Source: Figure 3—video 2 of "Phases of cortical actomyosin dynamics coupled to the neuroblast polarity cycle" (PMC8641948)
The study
The authors film whole neuroblasts (asymmetrically dividing neural stem cells) in brain explants from third-instar Drosophila larvae, and study cortical actin and myosin II and the polarity protein aPKC through the division cycle.

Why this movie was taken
It collects the replicate neuroblasts used to quantify aPKC movement after treatment with cytochalasin D (CytoD, 50 µM), a drug that acts on actin filaments. CytoD was added 2 min before the beginning of the movie. Left panel: aPKC-GFP, from its endogenous promoter. Middle: mRuby-LifeAct, an actin sensor driven by insc-GAL4 in neuroblasts and their progeny. Right: merge (aPKC green, LifeAct magenta). Each image is a maximum intensity projection of the front half of the cell, from about 40 sections 0.5 µm apart, taken every 10–15 s. The file appears to join several clips, labelled by larva and neuroblast (NB) number, so the clock should restart between clips. Time is mm:ss relative to nuclear envelope breakdown. No scale bar is visible; cell orientation is not labelled.

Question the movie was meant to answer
How do cortical actin and aPKC behave over time in CytoD-treated neuroblasts, and does aPKC change position on the cortex?

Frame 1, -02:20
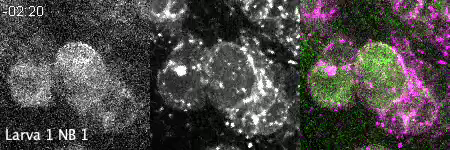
The larval neuroblast is a large stem cell that divides unequally, renewing itself and budding off a small ganglion mother cell from its basal side. In untreated neuroblasts, aPKC collects on the apical membrane in prophase, is drawn into a compact cap by metaphase and spreads out again after anaphase onset. The cap matters because aPKC phosphorylates fate determinants and so excludes them from the apical cortex, leaving them for the basal daughter. Cytochalasin D caps filament barbed ends and blocks their growth, so the experiment asks whether aPKC can still be gathered, and stay gathered, without a working actin network.

This neuroblast is in late prophase, 2 min 20 s before nuclear envelope breakdown and about 2 min into drug treatment. The elongated central cell, presumably the one being followed, already carries more aPKC at one pole, as a broad, grainy zone over a substantial diffuse pool. That pole faces away from the LifeAct-rich small cells, probably its progeny, so it is probably apical. LifeAct shows only a thin, spotty rim on the neuroblast, with bright clumps along its neighbours, consistent with actin already disrupted, although no pre-drug frame is available for comparison. One frame cannot show whether aPKC is moving.

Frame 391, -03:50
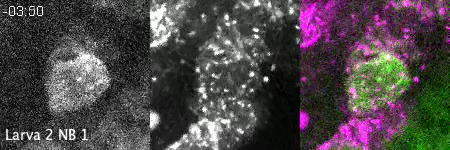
The first neuroblast kept its aPKC polarized through mitosis but did not compact it. Before breakdown, its grainy apical signal strengthened (−02:20 to −00:40). Afterwards the graininess faded where it stood while the apical membrane stayed marked, so at 08:00 aPKC was still a broad zone that graded into the diffuse pool, not a tight cap. This suggests that aPKC can still be recruited and held apically, but that the pulling step needs an intact actin network. Recruitment from cytoplasm is a likely source of the early increase, although slow transport along the cortex cannot be excluded. LifeAct puncta persisted on this cell to the end, mainly in its basal half, inside a thin rim that became smoother late and was brightest beside its neighbours, with no clear apical build-up. No furrow is visible by 08:00, so its later division cannot be judged.

The clip now changes to a new cell, Larva 2 NB 1, at −03:50, still in prophase. Its aPKC is patchy and stronger on one side, while LifeAct lies in scattered puncta across the surface, consistent with a fragmented actin cortex. This is a replicate, not a later state of the first cell.

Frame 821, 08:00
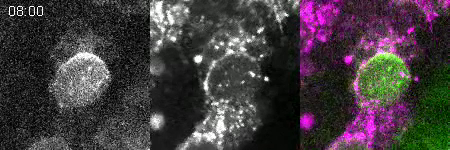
This second neuroblast repeats the first: aPKC becomes polarized on the membrane but is not gathered into a tight cap. A crescent strengthens until about 03:00, at the pole away from the LifeAct-rich cells, presumably its progeny, then holds its place to 08:00, still broad. Three brighter aPKC patches inside the cell outline, already distinct before breakdown, keep almost the same places to the end instead of merging or moving to the pole. If they lie on the front membrane, no flow is carrying them, although they could be internal. Retention at the pole therefore seems to tolerate the drug, whereas pulling the domain together probably needs intact actin.

Actin is reorganized rather than absent. LifeAct puncta over the cell surface thin out, mostly after breakdown, although a few on one flank hold their places to 08:00. A thin, nearly continuous rim is visible by about −02:00 and lasts, strongest on the opposite flank, not centred on the aPKC crescent. Puncta may be drug-induced aggregates, and some rim signal could belong to abutting cells.

The cell becomes only slightly rounder and keeps a tapered corner to 08:00, perhaps because its cortex builds tension poorly. No furrow is visible, so whether it can divide remains untested.

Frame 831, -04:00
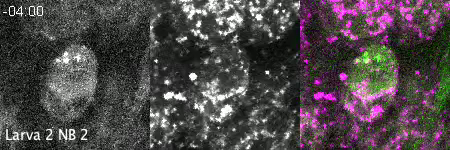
The second neuroblast ends at 08:10 with its aPKC crescent still broad and in place, and with no furrow, so the clip never shows it dividing.

The third replicate, Larva 2 NB 2, starts 4 min before envelope breakdown and about 2 min into treatment. Its aPKC is at an early stage of polarization: a few bright, separate patches lie near one pole, over a large diffuse pool. Patchy aPKC is also normal in untreated prophase neuroblasts, so the patches alone do not show a drug effect. What matters is whether they move together toward the pole, as they would with intact actin.

LifeAct is already broken into puncta over this cell. It is densest at the opposite end, along the border with a small, dimmer aPKC-GFP-containing cell, probably a recent daughter. That would make the patchy pole apical. The border actin may belong to either cell.

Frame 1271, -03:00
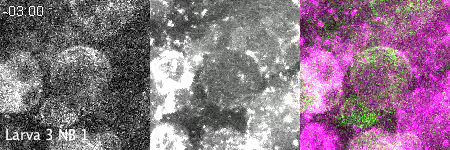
The third neuroblast also polarizes aPKC under the drug. Its separate patches grow and join into a brighter apical band, mostly before envelope breakdown, so recruitment to this pole continues while actin is disrupted. The band then keeps its place and depth to 08:00 and, if anything, spreads slightly wider across the pole. It shows no narrowing, so stable polarity without tight capping fits best.

LifeAct puncta on this cell become sparse after breakdown, leaving a faint haze and rim with no obvious apical build-up. From about 03:00, fine curved LifeAct lines appear across its front surface, on the basal side of the aPKC band, and one is distinct by 07:30. Some thin actin bundles may therefore survive or re-form, or they may be folds or processes of a neighbour; they do not draw the aPKC band together. The apical half rounds up by 04:00, and no furrow is visible by 08:00.

The fourth replicate, Larva 3 NB 1, begins at −03:00. Its aPKC forms a thin, weak arc along one pole, already polarized but not compact. LifeAct is low on the neuroblast beside very bright neighbours, but different signal levels and noise prevent comparing amounts between clips.

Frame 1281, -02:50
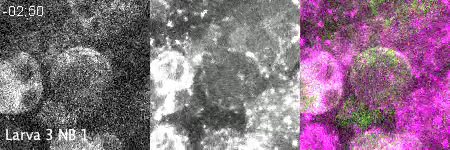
The fourth neuroblast did not visibly change in these 10 seconds. Its aPKC remains a thin, weak arc along the same pole, and the slight differences in its graininess are no larger than the noise. Patch movement would be hard to resolve over one interval in a signal this weak, so this neither supports nor excludes slow transport along the cortex.

LifeAct stays low over the neuroblast, with a few puncta near its edge and no build-up under the aPKC arc, so there is still no sign of an actin network gathering at that pole.

The aPKC-containing cell at the opposite end lies in a region with little LifeAct. Because aPKC-GFP uses its own promoter while LifeAct needs insc-GAL4, that cell may express little of the driver and need not be a recent daughter. The arc is therefore probably apical because aPKC marks that side, but the neighbours do not confirm it independently.

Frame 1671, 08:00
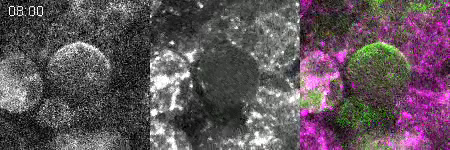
The fourth neuroblast repeats the pattern: it strengthens its apical aPKC but does not pull it into a compact cap. The weak arc becomes a clearer crescent mostly by 00:40, around envelope breakdown, at the pole where it began. It then holds that position through 08:00, still spanning a broad part of the apical side and grading into the diffuse pool. Growth in place fits recruitment from the cytoplasm better than long-range transport along the cortex, although noise could hide small movements. One aPKC patch well away from the pole also stays put, over a LifeAct punctum. Apical retention therefore tolerates fragmented actin, but this does not mean it needs none: in other experiments, removing actin filaments with latrunculin A lets aPKC spread into the basal cortex (PMC6524966).

LifeAct never builds up beneath the crescent; the neuroblast's few puncta fade, leaving it nearly featureless. Neighbouring cells also dim and their thick actin rims break into clumps along the borders. That clumping fits continuing drug action, but photobleaching may contribute to the dimming.

The neuroblast is round at 08:00, with no furrow or clear elongation, so these frames do not show whether it has entered anaphase.

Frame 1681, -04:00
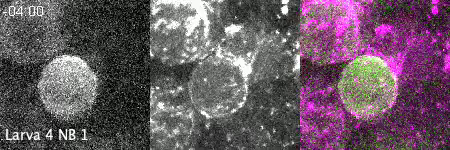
The fourth neuroblast's clip ends at 08:00 without showing division. The fifth replicate, Larva 4 NB 1, starts 4 min before envelope breakdown and about 2 min into treatment. It is barely polarized: aPKC is spread through a large pool across the cell, with only a slight enrichment along one side of the membrane, possibly the future apical pole. It therefore gives a good starting point for seeing whether a crescent can form once the drug is present.

Its actin looks less disrupted than in the earlier replicates. LifeAct outlines most of the cell in a fairly continuous, beaded rim, and short streaks as well as puncta lie across the surface, suggesting that some filaments or bundles remain. The drug may not yet have acted fully here, or this cell may simply express more LifeAct. The rim is brightest on one flank beside LifeAct-rich neighbours, which may contribute to it. The cell is already quite round, but one frame cannot show whether residual actin is moving aPKC.

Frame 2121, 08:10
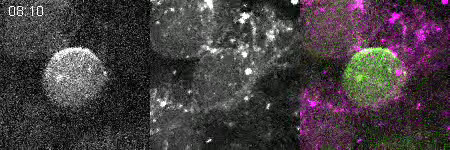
The fifth neuroblast builds an apical crescent after its actin cortex has broken up, the clearest case here of polarization under the drug. aPKC is only slightly enriched at the pole at −02:00, becomes a distinct crescent by 00:00, and holds that place through 08:10 without tightening into a cap. Growth in place again points to recruitment from the cytoplasm.

Several aPKC patches away from the pole stand out by 00:00, and at least one stays put to 08:10. If they are membrane patches, they are probably stranded because no actin flow carries them apically; projection cannot rule out internal structures.

The rim and streaks seen at −04:00 break into puncta by −02:00, so the drug had probably not yet acted fully. Most surface puncta disappear by 02:10, leaving haze. A neighbour's rim also breaks up, favouring drug action over a mitotic change. Clumps beside the crescent may belong to neighbours. The cell is round, with no furrow, at 08:10.

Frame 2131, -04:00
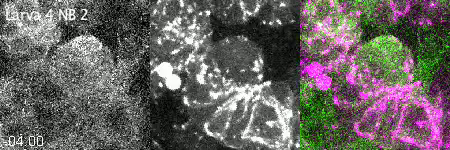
The fifth neuroblast ends at 08:10 with its broad crescent in place and no division. The sixth replicate, Larva 4 NB 2, starts 4 min before envelope breakdown, about 2 min into treatment, and already has weak polarity: aPKC is modestly enriched on the pole facing away from a cluster of LifeAct-rich cells, over a large diffuse pool. If those wedge-shaped cells are its progeny, as their position suggests, that pole is apical.

Actin looks unevenly affected. The neuroblast's exposed surface shows mostly haze and a faint, dotted rim, whereas clumps lie along its flanks and basal border, where neighbours may contribute. The clustered cells keep nearly continuous, beaded outlines. Their cortical filaments may turn over more slowly, or the drug may reach them later; membranes touching side by side would also double the signal. Without a pre-drug frame, the neuroblast's sparse actin cannot be attributed entirely to CytoD. Whether this early enrichment grows in place or moves apically remains to be seen.

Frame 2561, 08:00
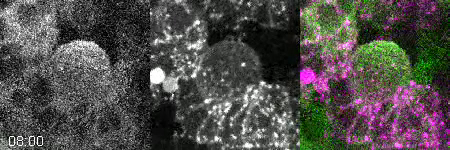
The sixth neuroblast repeats the pattern: it strengthens its apical aPKC but does not gather it. The weak enrichment becomes a brighter, grainy zone by −02:00, before envelope breakdown, and a smoother membrane crescent by 04:00. At 08:00 this still covers much of the apical side and, if anything, is broader than the early zone, the opposite of capping. Recruitment and retention at the pole again seem to persist while pulling fails.

The adjoining presumed progeny show the drug still taking effect. Their outer actin rims fragment between −04:00 and 00:00, while shared borders persist as beaded streaks before becoming mostly rows of puncta by 08:00. These cells show no sign of dividing, which favours drug action over a mitotic change and weakens the idea of protected actin: it was only slower to break up.

The neuroblast loses most flank clumps by 02:00, leaving haze, a faint rim and a few puncta. One bright punctum lasts to the end: it drifts slightly basally, then appears nearer the pole at about 05:30, by roughly a fifth of the cell's width, and stays there. The aPKC domain does not shift with it, so this looks like an isolated displacement, or one punctum replacing another, rather than sustained flow. The cell still becomes rounder, perhaps through internal pressure or residual tension. No furrow is visible.

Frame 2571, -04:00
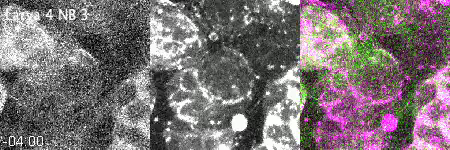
The sixth neuroblast's clip ends with its crescent still broad and no division. The seventh replicate, Larva 4 NB 3, starts 4 min before envelope breakdown, about 2 min into treatment, and has just begun to polarize: aPKC marks a short, thin membrane arc over a large, noisy diffuse pool. The arc lies away from a group of small LifeAct-outlined cells, probably progeny, so it is probably apical. Its small size need not mean capping, because early recruitment could also start as one patch. Whether it widens in place or draws in more aPKC is the test.

Actin is only partly disrupted. A beaded LifeAct rim still follows much of this neuroblast, strongest along the presumed basal border, where neighbouring cortex may add signal, and faint near the aPKC arc. The small cells also keep nearly continuous outlines. As in the fifth replicate, the drug has probably not yet acted fully, so some residual actin could still move aPKC early on.

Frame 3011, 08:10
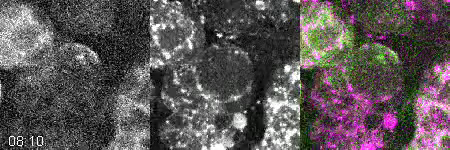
The seventh neuroblast strengthens its aPKC domain in place, with no sign of gathering. The faint arc becomes a distinct crescent by about 00:10, around envelope breakdown. It then holds the same pole through 08:10, covering about the same stretch of membrane throughout. Because the arc brightens where it lies without shortening, recruitment explains it better than capping. A brighter aPKC patch just inside the crescent appears by about −03:00 and also stays put to the end; if it lies on the front membrane, it is probably stranded without an actin flow to carry it, although an internal structure is possible.

The neuroblast's beaded LifeAct rim weakens by −02:00 and is mostly gone from its exposed side by 00:10. The presumed progeny's outlines also break into puncta by then, again favouring drug action. A thin, faint rim is visible around much of the neuroblast at 08:10, so some cortical actin probably remains, but it is not concentrated apically. The cell is round, with no furrow.

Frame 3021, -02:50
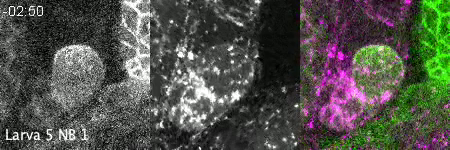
The seventh neuroblast's clip ends at 08:10 without division. The eighth replicate, Larva 5 NB 1, is already polarized in prophase, shortly after the drug was added: aPKC forms a broad, grainy zone across one pole, over a large diffuse pool. This pole faces away from clustered LifeAct-rich cells, probably its progeny, so it is probably apical. The zone does not clearly strengthen or narrow between −03:10 and −02:50, too short a time to test slow transport.

Its actin is already broken into scattered puncta and short fragments. The largest clumps lie along the presumed basal border, where neighbours may contribute, and LifeAct is sparse beneath the aPKC zone.

Nearby, tightly packed cells keep strong, continuous aPKC outlines but lack LifeAct. They are probably optic-lobe neuroepithelium, which would not express insc-GAL4. Their aPKC is evidently still held at cell borders this early, although their own actin is unreported, so the drug's effect there is unknown.

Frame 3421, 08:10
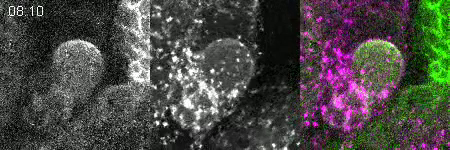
The eighth neuroblast keeps its aPKC at the apical pole but does not gather it. The grainy zone sharpens into a membrane crescent by 00:40, soon after envelope breakdown, and holds that pole through 08:10. Later, aPKC over the front surface fades, leaving mainly a thin rim around the apical dome. The rim does not shorten, so this looks more like loss to the cytoplasm, or bleaching, than capping. A brighter patch persists on one shoulder from 02:30 without being drawn to the centre.

Several LifeAct puncta on the neuroblast hold nearly the same places from before breakdown to 08:00, although most grow smaller and dimmer. If cortical, they argue against sustained actin flow. A faint, smooth rim remains, so some cortical actin probably survives.

The flattened apical side becomes domed by 00:40, while the basal end stays tapered; no furrow is visible. The presumed neuroepithelium's aPKC outlines look more broken by 08:10, perhaps from junctional disruption or a focus shift.

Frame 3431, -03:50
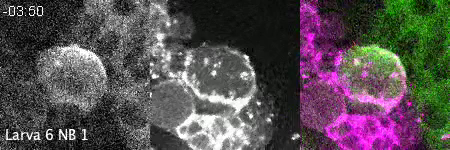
The eighth neuroblast's clip ends at 08:10 with its crescent uncapped and no division. The ninth replicate, Larva 6 NB 1, starts at −03:50, about 2 min into treatment, with aPKC already enriched along a broad arc of membrane over a large diffuse pool. This arc faces away from a cluster of small LifeAct-rich cells, probably its progeny, so it is probably apical.

Its actin cortex is among the least disrupted so far. LifeAct forms a thick, nearly continuous band on the presumed basal side and a beaded rim up the flanks, but is thinner apically, with a few clumps over the surface. The flattened cell pressed against the basal side, perhaps a recent daughter, may share that band. The cluster's outlines are also still continuous. As in the fifth and seventh replicates, the drug has probably not yet acted fully, so residual actin could still move aPKC early on; whether this arc later narrows is the test.

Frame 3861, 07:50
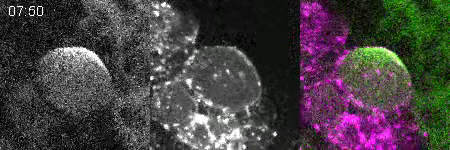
The ninth neuroblast keeps its aPKC in a broad apical crescent while its remaining actin breaks up. The grainy early arc becomes a smoother crescent by 00:10 and still spans the apical dome at 07:50. Weak aPKC along the flanks becomes less distinct, but the domain does not draw into a cap, so selective retention or cytoplasmic exchange fits better than pulling. The dim centre of its diffuse pool fills in between −01:50 and 00:10, as expected when nuclear envelope breakdown lets cytoplasmic aPKC enter.

The LifeAct puncta are the best flow test so far: several hold nearly the same positions from 02:10 to 07:50 while fading. If cortical, they show that this surface is not streaming apically.

The basal LifeAct band lasts longest, thinning after 00:10, breaking into segments by 04:10 and becoming mostly beads by 07:50. The neuroblast meanwhile bulges basally, narrowing the flattened cell beneath it, probably by mitotic rounding. No furrow is visible.

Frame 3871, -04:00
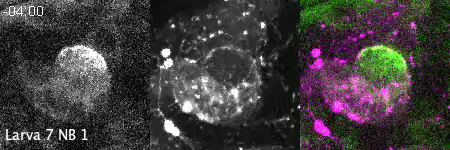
The ninth neuroblast ends at 08:10 with its broad apical crescent and surface LifeAct puncta still in place, and no furrow. The tenth replicate, Larva 7 NB 1, is already strongly polarized 4 min before envelope breakdown, about 2 min into treatment. Its aPKC covers most of a rounded dome, brightest at the membrane, facing away from a LifeAct-rich cluster that is probably its progeny, so this pole is probably apical. Polarity this strong so early may predate the drug, making this cell a better test of whether aPKC is retained than of whether polarity can form.

LifeAct on the dome is a thin, fairly even rim with almost no surface puncta, so some cortical actin probably remains, but it is sparse beneath the aPKC. The largest clumps lie in the presumed progeny and along their border with the neuroblast. Those cells partly overlap its basal side in projection, obscuring its basal cortex and where its aPKC ends.

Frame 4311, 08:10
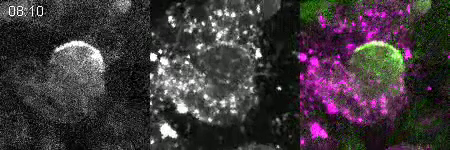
The tenth neuroblast passes the retention test: its strong, early apical aPKC stays on the membrane for more than 12 min while surrounding actin breaks down, yet is never gathered into a cap. The grainy dome signal sharpens into a crescent by 00:00, which still reaches from one shoulder of the apical dome to the other at 08:10. A brighter zone just inside one shoulder, present at 00:00 and 02:00, later blends into the diffuse pool instead of moving to the pole centre. As in the eighth neuroblast, loss to the cytoplasm or bleaching fits better than capping.

A thin LifeAct rim survives on the dome to 08:10, so some cortical actin probably remains but does not appear to pull aPKC together. In the presumed progeny, LifeAct breaks into more numerous puncta, finer by 06:10, favouring continuing drug action. The LifeAct-poor part of the neuroblast extends basally by then, possibly from rounding or shifting of the overlapping cells. No furrow is visible.

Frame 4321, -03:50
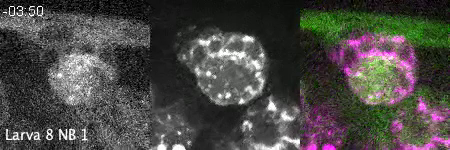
The tenth neuroblast's clip ends at 08:10 with its broad crescent in place and no division. The eleventh replicate, Larva 8 NB 1, starts at −03:50, about 2 min into treatment, and is barely polarized. aPKC fills the cell as a grainy diffuse pool, with a faint enrichment along the membrane facing a cluster of LifeAct-rich cells and a few brighter spots elsewhere, one on a flank and another near the opposite pole. If the faint line is early recruitment, the apical pole faces this cluster, which would then be unlikely to be recent progeny; one noisy frame cannot settle this. Like the fifth replicate, this cell can test whether a crescent forms under the drug.

Its actin is only partly disrupted. LifeAct forms a thick, nearly continuous band along the border with the cluster, where the neighbours' cortex may contribute, and a clumpy rim on one flank. It thins to a fine rim at the opposite pole, with separate puncta nearby. Some cortical filaments therefore probably remain and could still move aPKC early on. Whether the spots travel or stay put will be informative.

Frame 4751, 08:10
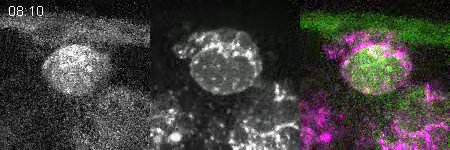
The eleventh neuroblast builds an aPKC crescent while its actin breaks down, at the pole facing the LifeAct-rich cells. The faint enrichment along that border becomes a clear line by −01:50 and a broad crescent by 00:10. The apical pole therefore faces that cluster, so those cells need not be its recent progeny.

The crescent forms in place and never tightens. The flank aPKC spot fades without travelling to it, and the spot at the opposite pole stays where it was to the end, only somewhat dimmer. They overlap LifeAct puncta, so they may be aPKC trapped in actin aggregates, or bleed-through. By 08:10 the crescent blends into a brighter diffuse pool, suggesting weaker retention late, although a cell tilt could look similar.

Surface LifeAct puncta shrink and fade, leaving haze and a thin rim. The band beneath the crescent lasts past 06:10 before fragmenting, so some actin, perhaps the neighbours', persists there without evident capping. No furrow is visible.

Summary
The larval neuroblast prepares to divide unequally by placing aPKC on its apical membrane. In untreated cells, patches of aPKC start moving together toward the pole about 90 s before envelope breakdown and condense into a compact cap, a step that needs actin (PMC6524966). This movie joins eleven CytoD-treated replicates, most running from about −04:00 to 08:10.

At the start, aPKC ranged from barely polarized (Larva 4 NB 1, Larva 8 NB 1) to strongly polarized (Larva 7 NB 1), over a large diffuse pool. By about 00:00 to 00:40 most cells had a clearer apical domain, which strengthened in place and stayed broad to the end. In Larva 8 NB 1 the crescent blended into the diffuse pool by 08:10.

Cortical LifeAct was already punctate in some cells and broke up by about −02:00 in several others. Puncta usually dimmed after envelope breakdown, often leaving haze and a thin rim, but some lasted to the end. Some cells became rounder, and none formed a visible furrow. Untreated neuroblasts examined from the same study still held a compact cap at about 07:30, so these clips end too early to judge division.

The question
The movie answers largely yes for the period before anaphase. Under CytoD, cortical actin fragments and fades, without a clear apical build-up. aPKC still polarizes and generally stays at its original pole, but is not gathered into a tight cap. Untreated neuroblasts examined from the same study had compact caps by about 02:30. Larva 4 NB 1 (−02:00 to 08:10) best shows a crescent forming after actin breakup; Larva 7 NB 1 (−04:00 to 08:10) best shows retention; Larva 6 NB 1 (02:10 to 07:50) and Larva 5 NB 1 show nearly stationary LifeAct puncta. Recruitment from the cytoplasm with apical retention fits best.

Retention under CytoD does not show that actin is dispensable. Latrunculin A, which removes filaments, lets aPKC spread into the basal cortex (PMC6524966), so the actin that survives CytoD may still help to hold it. Noise and projection could hide small movements, and one LifeAct punctum in Larva 4 NB 2 did shift. Later aPKC redistribution cannot be judged.

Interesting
1. Surface LifeAct puncta often fade in the neuroblast around or after envelope breakdown, while neighbours keep theirs (Larva 4 NB 2, 08:00), but in Larva 5 NB 1 and Larva 6 NB 1 several persist in place. Mitotic entry may disperse aggregates, or the drug may act at different rates; confidence is moderate. Adding CytoD at different cell-cycle stages, with bleaching controls, would separate these.

2. Some aPKC patches outside the crescent stay put. Those in Larva 2 NB 1 (−02:00 to 08:00) mostly lack matching LifeAct, whereas those in Larva 3 NB 1 and Larva 8 NB 1 overlap LifeAct puncta. They may be clusters anchored to membrane or trapped in actin aggregates; confidence is low, because projection could include internal structures and bleed-through is possible. A membrane marker, Par-6 imaging and photobleaching could test this.

3. Some neuroblasts change shape despite sparse cortical actin: Larva 5 NB 1 domes apically by 00:40 and Larva 6 NB 1 bulges basally, whereas Larva 2 NB 1 keeps a tapered corner to 08:00. Internal pressure or residual actomyosin may suffice. Confidence is moderate for the shape changes and low for their cause. Myosin imaging, osmotic shifts and Rho-kinase inhibition could distinguish these.

